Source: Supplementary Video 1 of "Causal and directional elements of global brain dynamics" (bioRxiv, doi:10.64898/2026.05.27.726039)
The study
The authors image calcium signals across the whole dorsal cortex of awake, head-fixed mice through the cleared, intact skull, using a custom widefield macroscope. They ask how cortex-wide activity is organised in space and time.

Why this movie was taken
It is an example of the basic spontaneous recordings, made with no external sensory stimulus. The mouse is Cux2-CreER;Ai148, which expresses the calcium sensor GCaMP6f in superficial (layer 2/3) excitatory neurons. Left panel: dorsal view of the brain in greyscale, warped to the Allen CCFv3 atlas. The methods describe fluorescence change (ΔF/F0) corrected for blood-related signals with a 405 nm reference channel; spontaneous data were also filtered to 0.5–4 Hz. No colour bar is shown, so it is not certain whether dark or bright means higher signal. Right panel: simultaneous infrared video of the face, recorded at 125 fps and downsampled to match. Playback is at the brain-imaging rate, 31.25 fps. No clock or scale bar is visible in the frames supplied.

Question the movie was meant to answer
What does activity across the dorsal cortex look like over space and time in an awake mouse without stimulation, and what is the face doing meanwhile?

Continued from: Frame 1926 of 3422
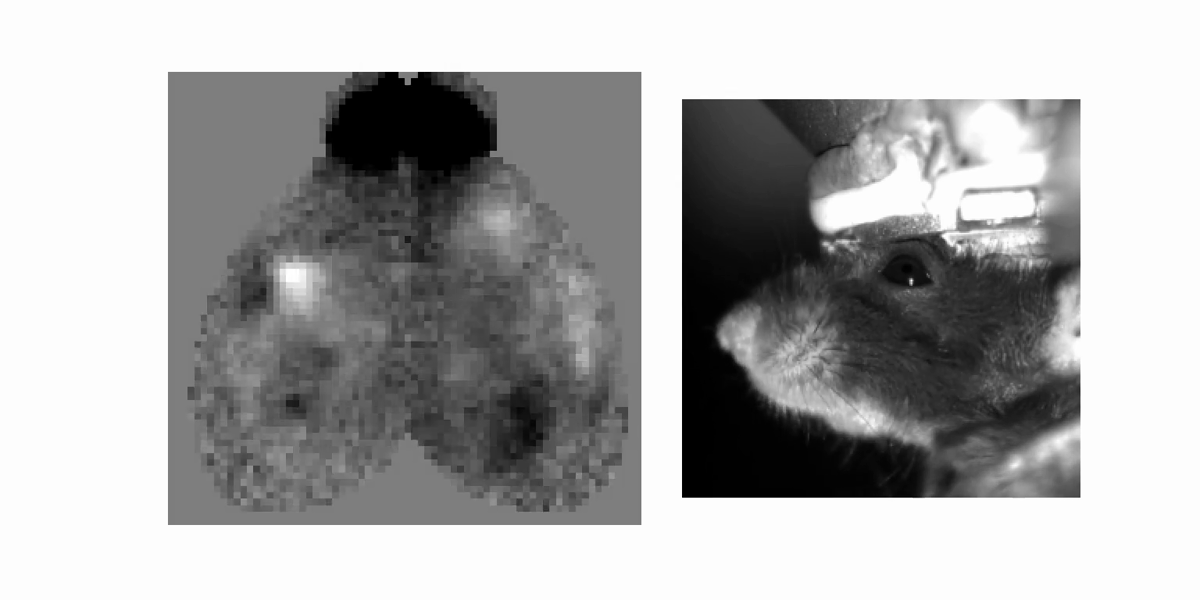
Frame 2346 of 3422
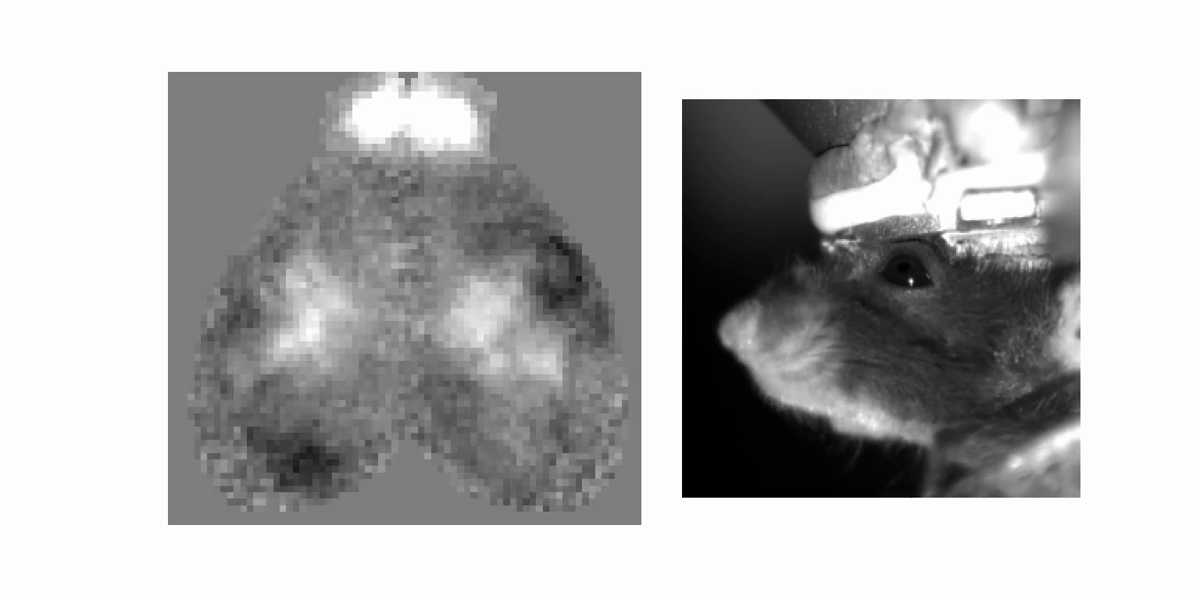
Over about 13 seconds, layer 2/3 populations move from strong lateral activity through a weakly patterned period to a paired medial pattern, and the change follows the mouse's movement. While the face is still (62.4–64.2 s), probable whisker sensory cortex swings between deeply dark and saturated bright on both sides, reversing within 0.2–0.4 s. From about 65 s the snout moves and the whisker pad is often blurred, and these lateral swings become small. Self-motion may desynchronise lateral sensory cortex, as active states do in other work, although this film alone cannot show the cause.

The midline and retrosplenial cortex instead flash bright during the movement, most strongly at 67.4 s with a bright margin, then darken. Their shared timing favours activity in medial cortex, with some contribution from motion or blood possible. At 73.6 s paired medial frontal areas brighten without retrosplenial cortex. Finally limb, trunk and adjoining parietal areas brighten bilaterally as the whisker pad blurs strongly; a dark lateral sensory patch in one hemisphere and a dark visual patch in the other keep this state asymmetric.

The olfactory bulbs saturate bright even while cortex is weakly patterned, so strong bulb activity does not require a strong cortical pattern. They briefly differ from each other but usually swing together.

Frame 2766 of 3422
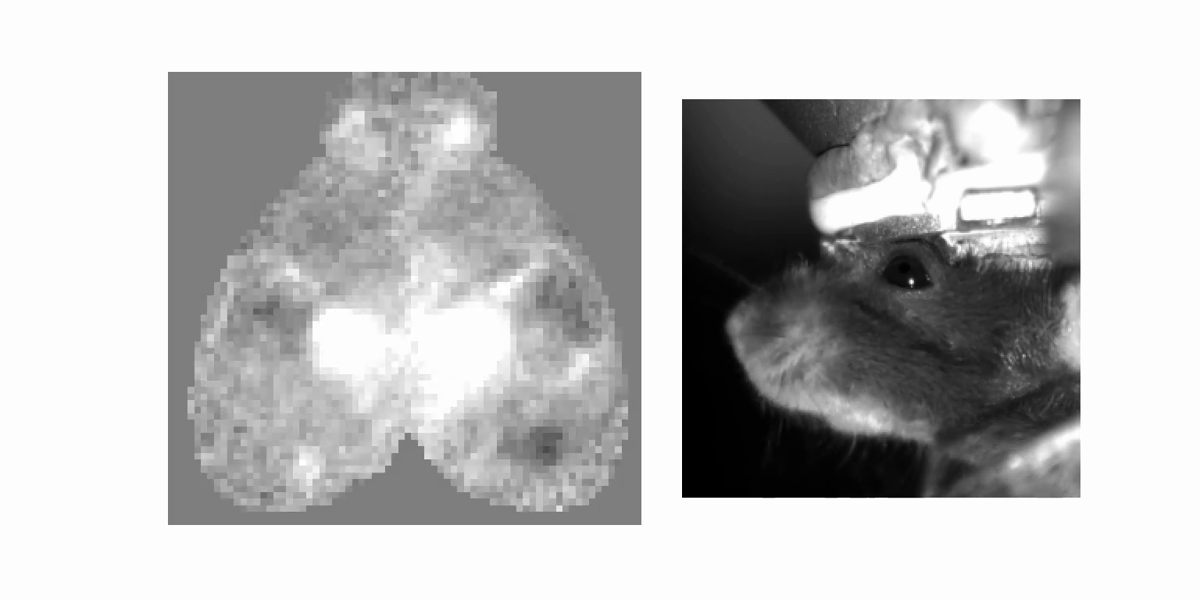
Over about 13 seconds, layer 2/3 populations alternate between a medial network that appears with facial movement and the lateral motif seen when the face is calmer. At 76.6 s limb and trunk cortex turn deeply dark on both sides, and by 77.2–77.4 s limb, parietal and retrosplenial cortex brighten strongly. The olfactory bulbs swing with them, dark then bright. As the snout quietens, anterolateral cortex and whisker sensory cortex resume paired swings (82.6–83.6 s), often with opposite signs.

Movement then returns. Anterolateral cortex turns deeply dark while compact whisker foci stay bright, and within 0.6 s retrosplenial cortex and the midline saturate (84.5–84.7 s). At 86.2 s the medial territory is dark and 0.2 s later bright. Near 88.2 s the eyelid partly closes and the snout draws back; 0.4 s later the medial territory saturates again, the third strong medial event after an eyelid movement. A startle-like or grooming-like movement, or an arousal signal, could drive both, but medial events also occur with the eye open.

Thin, oblique bright lines and a bright lateral margin suggest that vessels or brain motion contribute to the last state. The bulbs are only moderately bright as medial cortex saturates, so the coupling is not rigid.

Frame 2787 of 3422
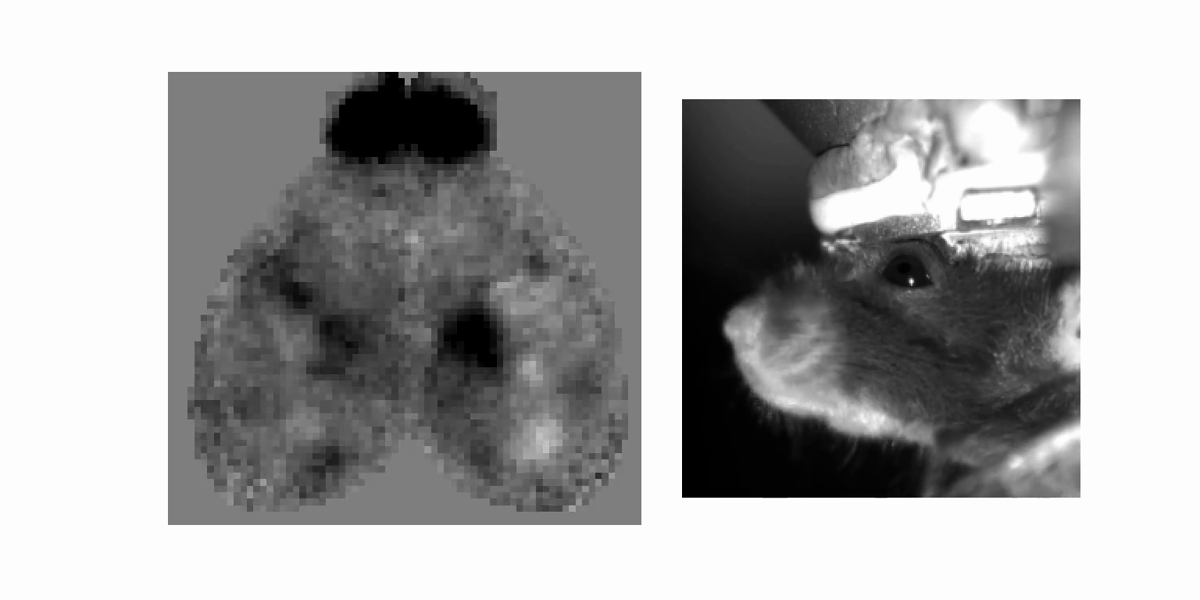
The medial event collapses within about 0.2 s, and the layer 2/3 populations then split into unequal domains before the same medial territory swings the opposite way. As probable limb, trunk and parietal areas fall from saturation, anterolateral cortex brightens weakly on both sides. A bright somatosensory patch then stands out in one hemisphere only. By about 0.6 s, dark medial foci lie on both sides, compact and deep in one hemisphere but weaker in the other, which suggests unequal local responses to shared drive. Band-pass undershoot could also produce such a rebound, so it need not mean suppression. The oblique vessel-like line flips from bright to dark, strengthening a vascular or motion explanation for that line.

The olfactory bulbs saturate about 0.2 s after the medial peak, then reverse fully by the time the medial foci are dark, so the two swing together with the bulbs slightly behind. The sharp whisker pad blurs and the snout shifts over the same last step. Sniffing and whisking are often coordinated in mice, so one movement rhythm could pace the bulbs and, through facial or body sensation, medial somatosensory cortex; that link is a guess.

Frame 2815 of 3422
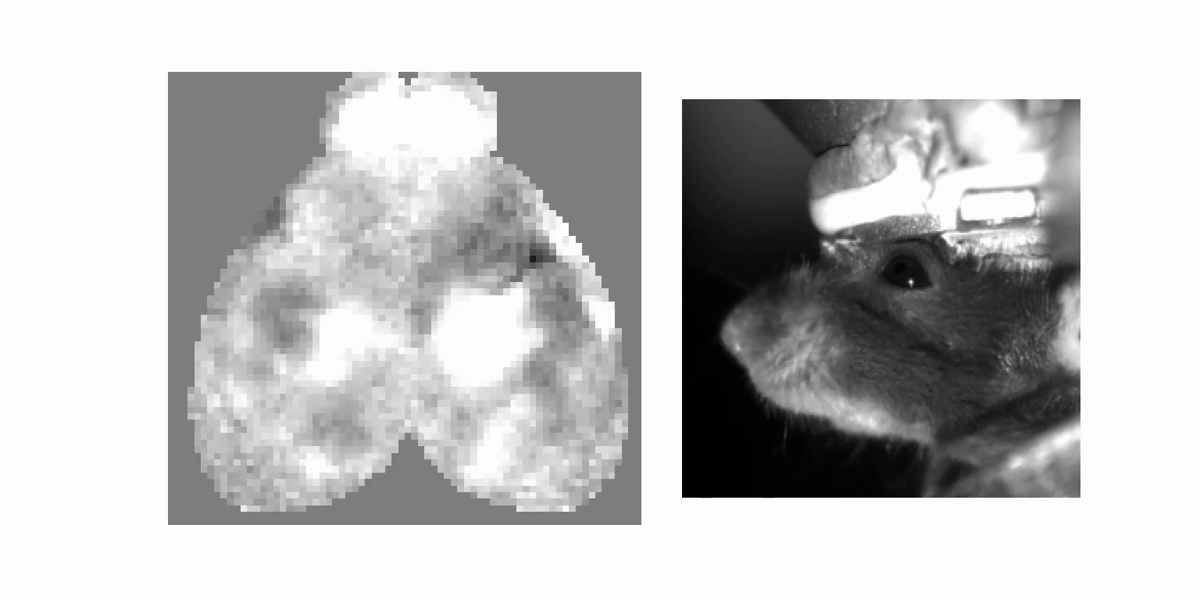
The layer 2/3 populations in the medial territory complete another bilateral swing, about 1.5 s after the previous bright peak. The dark focus in probable limb and trunk cortex holds in one hemisphere while its partner deepens over about 0.4 s, until the two nearly join across the midline. The earlier inequality was therefore partly a lag, which fits shared or callosal drive. The leading hemisphere also brightens more strongly first, before both foci saturate. Probable orofacial or frontal areas stay relatively dark at different sites in each hemisphere, so neighbouring territories still diverge. This slow cycle could be a network rhythm or filter ringing. The sharply bright lateral margin and diffuse brightening suggest brain motion contributes to the last state.

The olfactory bulbs rise toward neutral, briefly take opposite signs, go dark again, then saturate bright, while the medial dark phase spans the first swings; this faster rhythm fits breathing. Bulbs and medial cortex nevertheless reach their bright peak in the same step. The whisker pad is never fully sharp and the snout moves more than in the quiet periods, so this swing, like the earlier medial ones, occurs in a moving animal, although no single movement matches its phase.

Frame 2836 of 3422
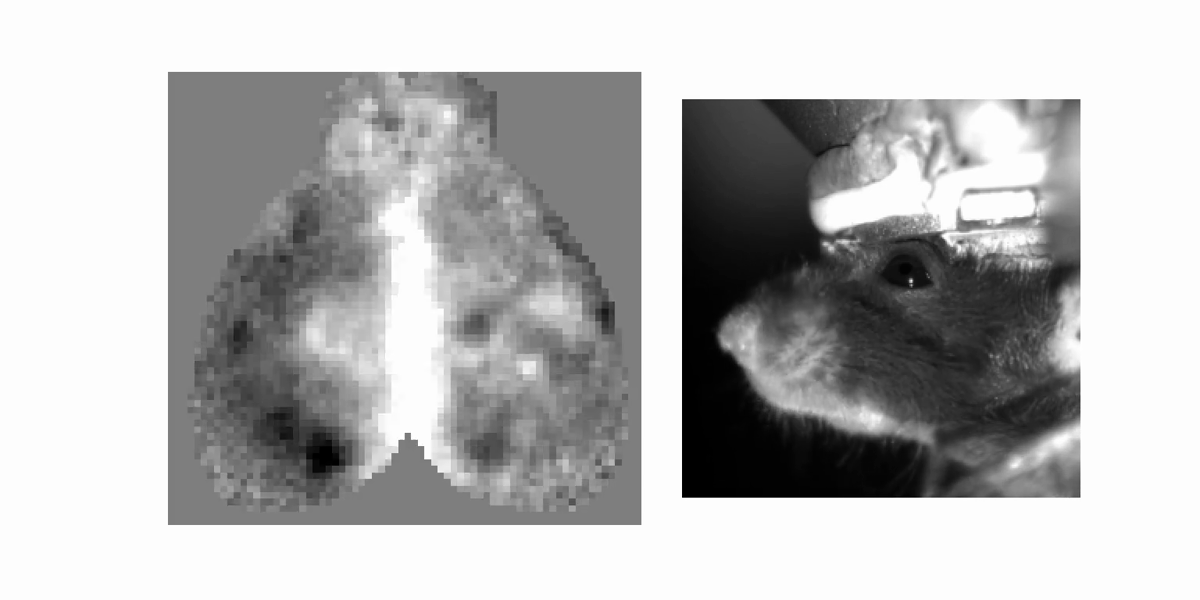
The paired medial event collapses within about 0.2 s, and the layer 2/3 populations then fragment, so the shared drive has probably waned again. A bright focus, probably in medial visual cortex, appears in one hemisphere. By about 0.4 s, somatosensory and parietal patches brighten unequally on the two sides, while a dark posterior focus forms in the opposite hemisphere. That first posterior focus then becomes deeply dark, with a weaker dark partner. Visual or parietal populations can thus swing at different times in each hemisphere, though filtering may exaggerate the reversal.

A sharply bordered midline band saturates by about 0.6 s, from frontal cortex to the posterior edge, and flares over retrosplenial cortex, which brightens with it. The authors' companion recordings show nearly the same midline and retrosplenial shape as a recurring pattern in four cell classes, and a similar one with a voltage sensor. This favours a real contribution from retrosplenial, cingulate and medial motor neurons. Sinus blood and brain motion remain possible additions, because those recordings share the same optics problem over the sinus. The whisker pad is partly blurred and the face is still moving, as in earlier midline flashes.

The olfactory bulbs outlast the medial collapse, then fade unequally.

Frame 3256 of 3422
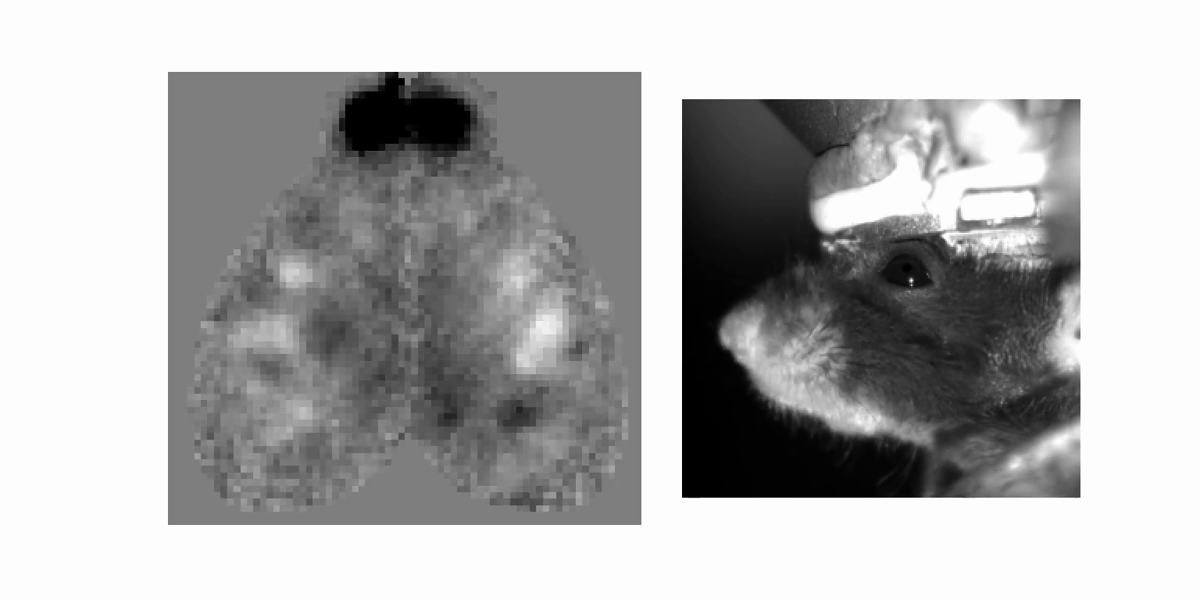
Over about 13 seconds, layer 2/3 populations leave the medial network and work mainly through lateral sensorimotor territory as the face becomes still. After a last medial dark phase at 91.0–91.2 s, anterolateral cortex saturates on both sides at 93.7 s and turns deeply dark 0.4 s later, when whisker and limb sensory cortex is bright. Between 98.3 and 100.1 s, probable whisker sensory cortex swings repeatedly between dark and bright extremes on both sides, while frontal motor foci usually take the same sign. This is the four-part pattern again, now clearly bilateral. It supports both sensory–motor coupling within a hemisphere and coupling across the midline.

One-sided states also occur: a dark arc through frontal and lateral sensory cortex, a frontal and a lateral focus brightening mainly in one hemisphere, and a saturated focus behind a dark lateral area without an equal partner, so local input probably matters too.

The whisker pad stays mostly sharp and no saturating midline event appears, which fits a link between the medial network and movement. When the snout moves briefly near 103 s, limb and trunk cortex darkens along with anterolateral cortex.

The olfactory bulbs keep reversing, briefly differing from each other, without matching the whisker-cortex swings.

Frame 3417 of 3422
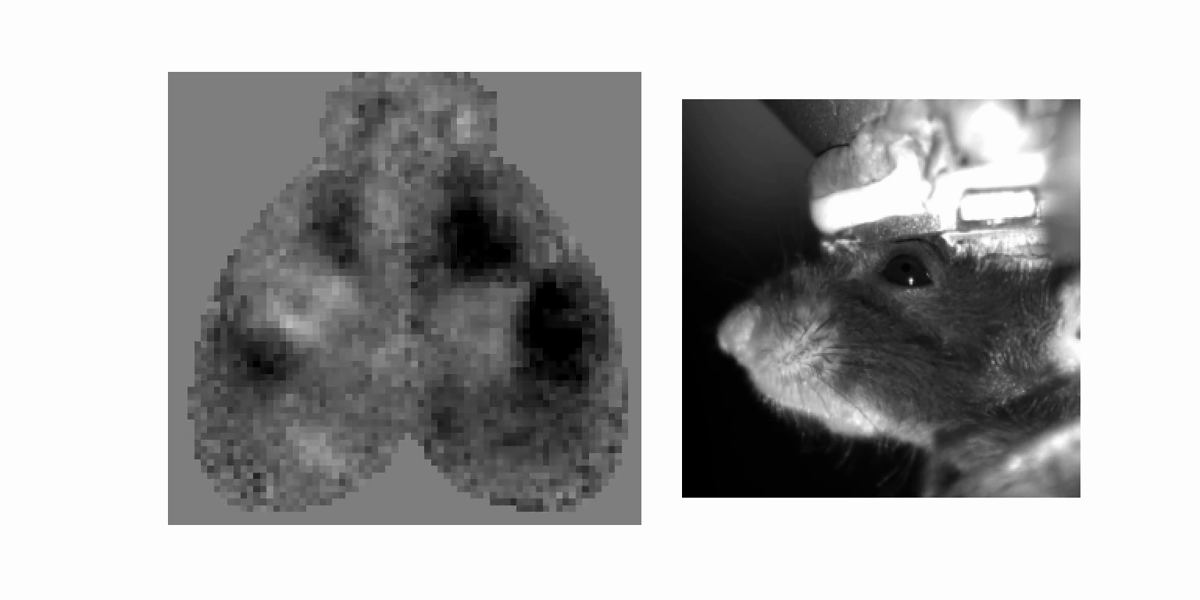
Over about 5 seconds, layer 2/3 populations revisit several earlier motifs, supporting a limited repertoire of cortical states recombined with variable symmetry. Anterolateral, whisker and frontal motor cortex are first dark together; 0.2 s later anterolateral motor and orofacial cortex saturates bright on both sides, with dark foci just behind it in probable whisker cortex. The two territories can therefore share a sign at one moment and oppose each other the next, which suggests separate drives or a delay rather than fixed antagonism. About 0.9 s later the hemispheres diverge: one has a broad bright sensorimotor patch, the other a dark focus in roughly matching territory, although probable visual cortex darkens on both sides. Medial limb and parietal areas then darken weakly on both sides before cortex quiets.

Near 109 s frontal motor and lateral sensory areas brighten, more in one hemisphere, then 0.2 s later darken, most deeply in the other. Both sides join each swing to differing degrees, consistent with sensory–motor coupling and uneven callosal or shared recruitment.

The whisker pad stays mostly sharp, with only a small nose-tip change during the medial state, so these transitions need no obvious whisking. The olfactory bulbs reverse repeatedly, then sit near neutral as cortex becomes strongly patterned, again indicating partly separate drive from lateral cortex.

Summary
Layer 2/3 excitatory neurons connect areas within and between hemispheres, and GCaMP6f reports their pooled calcium. Without stimulation, these populations move through a small set of recurring patterns that turn over within about 0.2 s. They match patterns the authors show in companion recordings: an anterolateral motor and orofacial pair; a four-part whisker sensory and frontal motor pattern; a medial limb pair; a visual pair; and a midline and retrosplenial pattern. Activity is mostly bilateral, but unequally so: left–right correlation is about 0.94 in retrosplenial, 0.85 in anterolateral, 0.69 in limb, 0.55 in whisker and 0.36 in visual cortex. Earlier widefield work likewise found symmetry falling away from the midline and low in monocular visual cortex (PMC6510533). Whisker cortex sometimes opposes anterolateral cortex (59–61 s) but overall weakly agrees with it. Medial events near 18.8, 55.5, 86.4, 88.5 and 90.1 s saturate and collapse within about 0.2 s. Shared thalamic, callosal or arousal drive could produce the symmetry, and local input the departures. Bright probably means higher calcium; filtering may exaggerate the dark reversals, and brain motion adds to some broad events (61 and 88–90 s).

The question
The movie answers it largely. Spontaneous activity is regionally patterned, fast, and often but not always bilateral. Frame 1016 shows a paired sensorimotor state, frame 3417 an unequal one, and frames 589 and 2766 broad medial events. Meanwhile the face alternates between still periods with a sharp whisker pad (frames 1016, 3417) and bouts of whisking or sniffing with a blurred pad (frames 1912, 2787). The eye is usually open, but the mouse blinks near 13.1, 18.3, 43.0 and 55.5 s and partly closes the lid at 88.2 s. Facial movement changes which network dominates: in the stillest third of the film anterolateral, frontal and whisker areas swing more (whisker amplitude about twice that in the most active third), whereas midline and retrosplenial cortex swing more when the face moves. Sampling at about 0.2 s cannot show the direction of spread between areas, resolve fast breathing or whisking, or prove that movement leads.

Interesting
First, medial events follow eyelid closure more often than expected. Three of the five closures were followed within 0.6 s by joint saturation of limb and retrosplenial cortex, which occupies only about 3% of such windows; two were not, and other medial events came with the eye open. I am fairly confident of the association but not of its cause. The midline strip follows retrosplenial cortex (correlation about 0.8) and appears in the companion recordings across cell types and with a voltage sensor, so it is probably partly neural, with sinus blood or motion added. Check the 405 nm channel and brain displacement, use a GFP control, and evoke blinks with air puffs.

Second, the olfactory bulbs swing together (0.95) and are nearly unrelated to whisker and visual cortex, yet they covary with medial limb cortex (0.44), more when the face moves (0.52) than when it is still (0.18). Sniffing coordinated with whisking could pace both; awake head-fixed mice sniff at about 1.25 and 3.15 Hz (PMC3610170), inside the recorded band. The covariation is clear, the breathing link a guess. Record nasal airflow alongside imaging.

Third, frontal motor and whisker sensory foci change together within a hemisphere (0.54–0.63), but frontal foci are at least as well matched across the midline (0.75). Callosal or shared drive is therefore as reliable as sensory–motor coupling here, and neither dominates. Silencing one whisker cortex or the callosal axons would separate them.

